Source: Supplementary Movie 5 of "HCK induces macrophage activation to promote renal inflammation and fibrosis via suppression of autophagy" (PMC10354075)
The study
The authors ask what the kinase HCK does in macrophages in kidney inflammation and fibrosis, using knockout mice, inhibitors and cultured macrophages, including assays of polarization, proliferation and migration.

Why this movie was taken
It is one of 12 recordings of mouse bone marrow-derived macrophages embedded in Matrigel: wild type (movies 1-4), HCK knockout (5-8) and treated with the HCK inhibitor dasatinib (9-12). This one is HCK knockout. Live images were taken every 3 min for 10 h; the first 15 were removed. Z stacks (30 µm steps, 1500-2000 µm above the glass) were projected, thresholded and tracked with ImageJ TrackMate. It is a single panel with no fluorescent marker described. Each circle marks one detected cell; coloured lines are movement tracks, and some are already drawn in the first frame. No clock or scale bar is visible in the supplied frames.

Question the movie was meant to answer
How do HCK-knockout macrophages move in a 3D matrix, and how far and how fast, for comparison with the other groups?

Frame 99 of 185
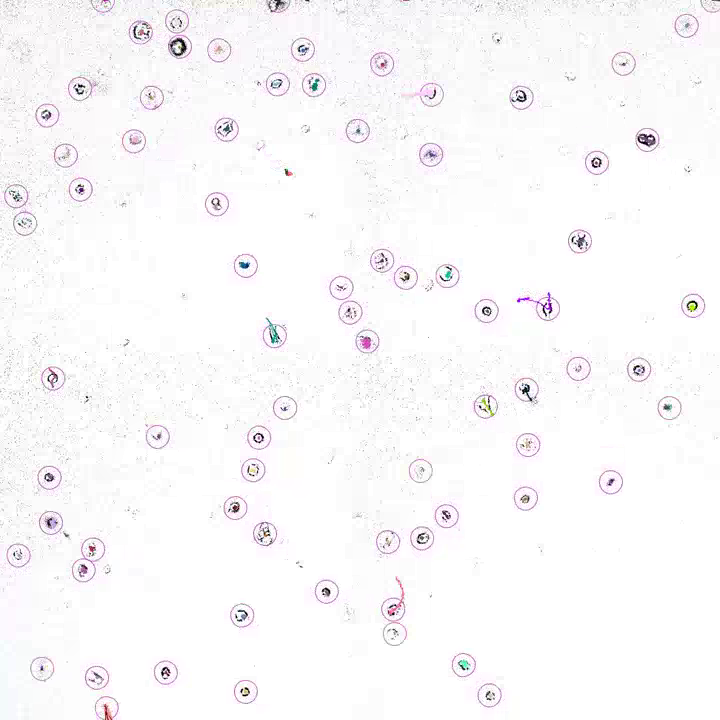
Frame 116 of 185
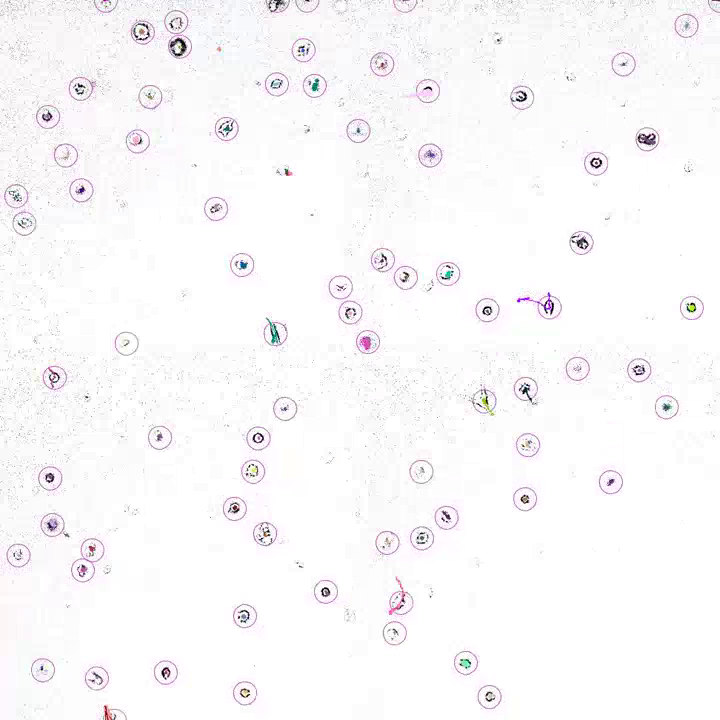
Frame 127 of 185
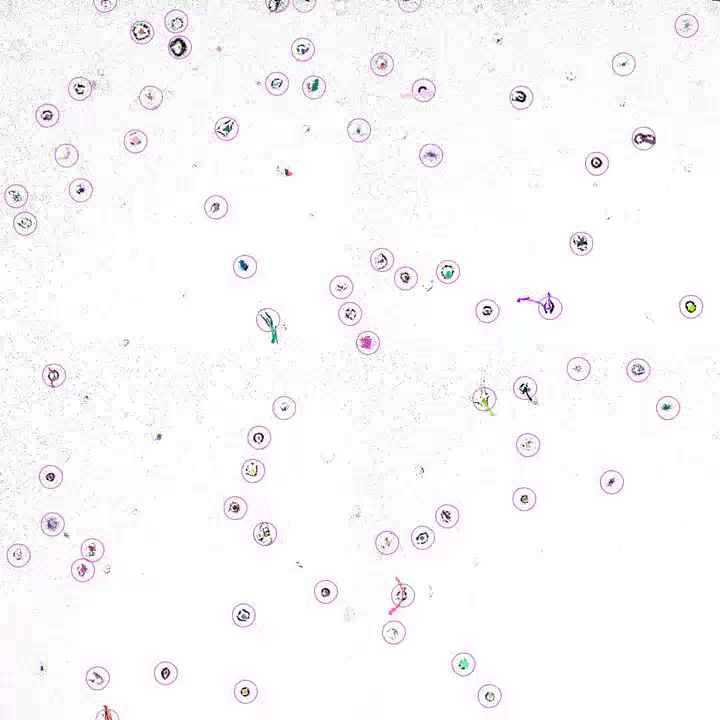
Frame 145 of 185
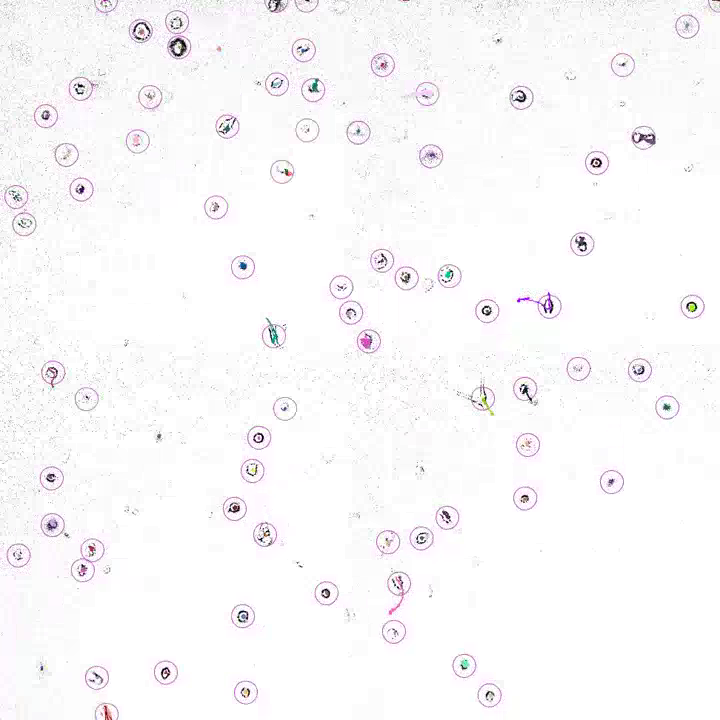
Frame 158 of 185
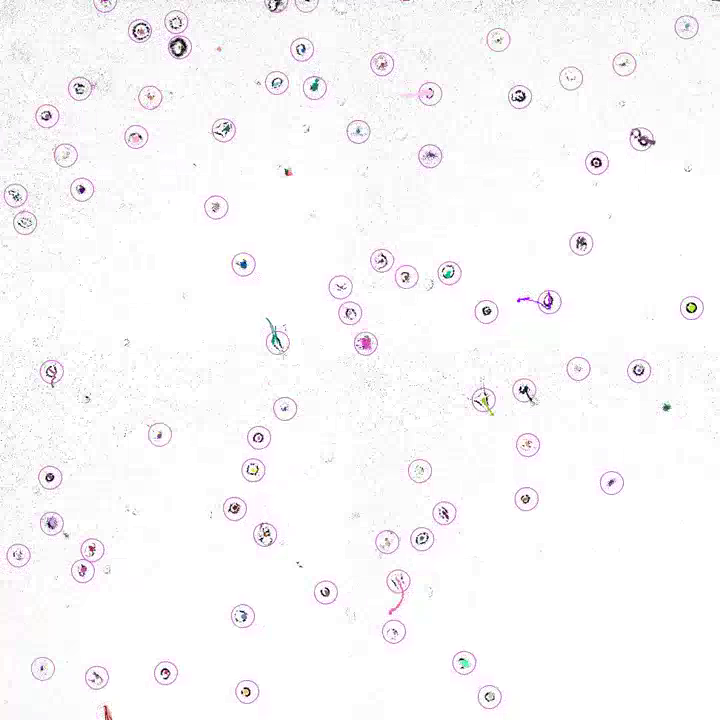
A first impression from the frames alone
Slow outward climb, much faster return over the same path: possible conditioned track. Frames: the cell is round and still until about frame 95. It then climbs roughly three and a half diameters in about 55 frames (near one diameter per 45-50 min). It comes back along the same curve at up to about two diameters in 24 min, then starts outward again at about three-quarters of a diameter in 15 min. The second and third passes are therefore faster than the first. Established: macrophages can open paths in dense matrix by proteolysis or deformation, and HCK supports podosomes and matrix degradation. Inference: the first pass may pay the cost of opening the gel and later passes reuse the opened track. If so, path-making would be slow but still possible without HCK. Elastic pull-back along a tether or recovery of displaced gel could also give a fast return.

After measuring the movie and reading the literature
Some macrophages retrace their own paths faster
A macrophage in gel crept along a curved path, then ran back over it about three times faster and set off again quickly, and 16 of 21 macrophages that recrossed their own ground in six movies were faster there than on new ground, though why is untested.

The cause cannot be tested here: the gel is invisible, and there is no protease inhibition and no second cell entering an old track. What can be tested is movement.

Macrophages in a dense gel must make room for themselves. The first reader saw one HCK-knockout cell creep along a curve, rush back, and leave again, and suggested that it reused its own track.

The movement is real. The cell is still until about frame 89, then advances over 40 px in about 60 frames. After a pause it returns along the same curve, within 1-2 px, crossing the middle 30 px in 13 frames against 43 on the way out. It leaves again and crosses the first stretch in 4 frames, where the first departure took 15. That repeat covers only about 10 px, and the first departure included start-up. Neighbours stay put and the field does not drift. Simple recoil is unlikely: the return gathers speed over about ten frames and the cell goes out again.

Does it repeat? Across six movies, 16 of 21 cells were faster on revisited than on new ground (ratio 1.31); with tracks reversed, 9 of 20. Comparing passes over the same place, 14 of 21 were faster later, or 11 of 18 outside this movie. By movie: Movie 5, 3 of 3; Movie 7, 3 of 3; Movie 1, 5 of 6; Movie 6, only 2 of 6; Movie 9, 1 of 2; Movie 2, 0 of 1. The best repeats are a knockout cell in Movie 7 that shuttles through its starting point and a wild-type cell in Movie 1.

Several measurements count against a pure track effect. Four of 16 fast runs were mostly on new ground, and in one, in Movie 1, I saw no clear earlier process. In 30 of 48 cells, new-ground speed rose in the second half, and the fastest new-ground steps became faster late. Wild-type cells alone give no clean forward/reversed contrast. A switch in cell state may therefore contribute, although revisited ground was faster at matched times. Thresholds were exploratory and depth is projected away.

The source paper reports only velocities. Macrophage path-making and Matrigel tunnelling are known. Faster movement on self-conditioned ground is published for MDCK cells on surfaces. What remains is a small repeat-pass measurement in macrophages in 3D; the literature search was limited.

The deciding test: labelled gel, first and later passes of each cell, with and without protease inhibition.

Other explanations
Cell activation or switch to a faster migration mode, alone or with the track (about 30%). For: 30 of 48 cells were faster in the second half of their new-ground travel (ratio 1.11, p=0.005), and the 95th percentile of new-ground speed rose from 0.97 to 1.81 px/frame; fast runs on new ground exist (4 of 16). Against: median new-ground speed stays at 0.47-0.57 px/frame; the revisited excess survives time matching, although that matching pools cells and does not match each cell's own state.
Chance, selection of cells fast enough to recross ground, or depth lost in projection (about 13%). For: the target was picked by eye; Movie 6 is against the trend; z is not visible. Against: the same path should have the same tilt both ways; the pooled paired counts.
Elastic recoil along a tether or of displaced gel (about 5%). Against: the return sped up over about 10 frames; the cell went out again; neighbours stayed still; the Movie 7 cell passed straight through its origin. Gel displacement itself was not imaged.
Attraction to a neighbour: the Movie 7 fast run ends at another cell. It may contribute there; nothing similar is seen for the target.
Tracking or display artefact (about 2%). Against: the outline follows the circle and the background is still.

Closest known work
Nearest opened: PMC8257581. MDCK cells on 1D tracks oscillate within visited ground, turn back at its edges, and have larger instantaneous speed on cell-conditioned substrates. Same: self-conditioning, retracing, faster on conditioned ground. Differs: epithelial cells on patterned surfaces, deposited footprint, roughly constant run speed within an oscillating trajectory. Left as new: measured first and later passes of macrophages in 3D Matrigel, in a small sample.
PMC4594015 (opened, a check, review): macrophages in dense matrix use protease-dependent mesenchymal migration and create paths; this mode is reduced in Hck-/- cells. No repeat-pass speed in the passages read.
PMC3578809 (opened): monocyte/macrophage cells tunnel in 3D Matrigel, dependent on CX3CR1 and Rho. No repeat-pass kinetics in the passages read.
PMC10729874 (not opened; abstract opening): MDA-MB-231 cells primed by confinement in microtracks for faster migration; relevant to the cell-state rival.
PMC10980809 (not opened; abstract opening): engineered interfaces guide rapid 3D migration.
PMID 19897576 (Blood 2010, not opened; described in the peer review file): HCK affects BMDM 3D migration, podosome organisation and matrix degradation.

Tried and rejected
Elastic recoil as sole cause: made unlikely by the second outward run and by the Movie 7 cell crossing its origin. Gel or stage drift: rejected by still neighbours. Uniform speeding up with time: not enough, since median new-ground speed is flat, but the rise in fast new-ground steps and the 30 of 48 within-cell increase keep a cell-state change open. An HCK-specific effect: not supported, too few cells. The Movie 9 cell at (289,591) was not relied on individually because its positions look like detection jumps; it remains in the pooled count of a check and was not removed by hand from a check. A check failed on an import; a check only imported modules.

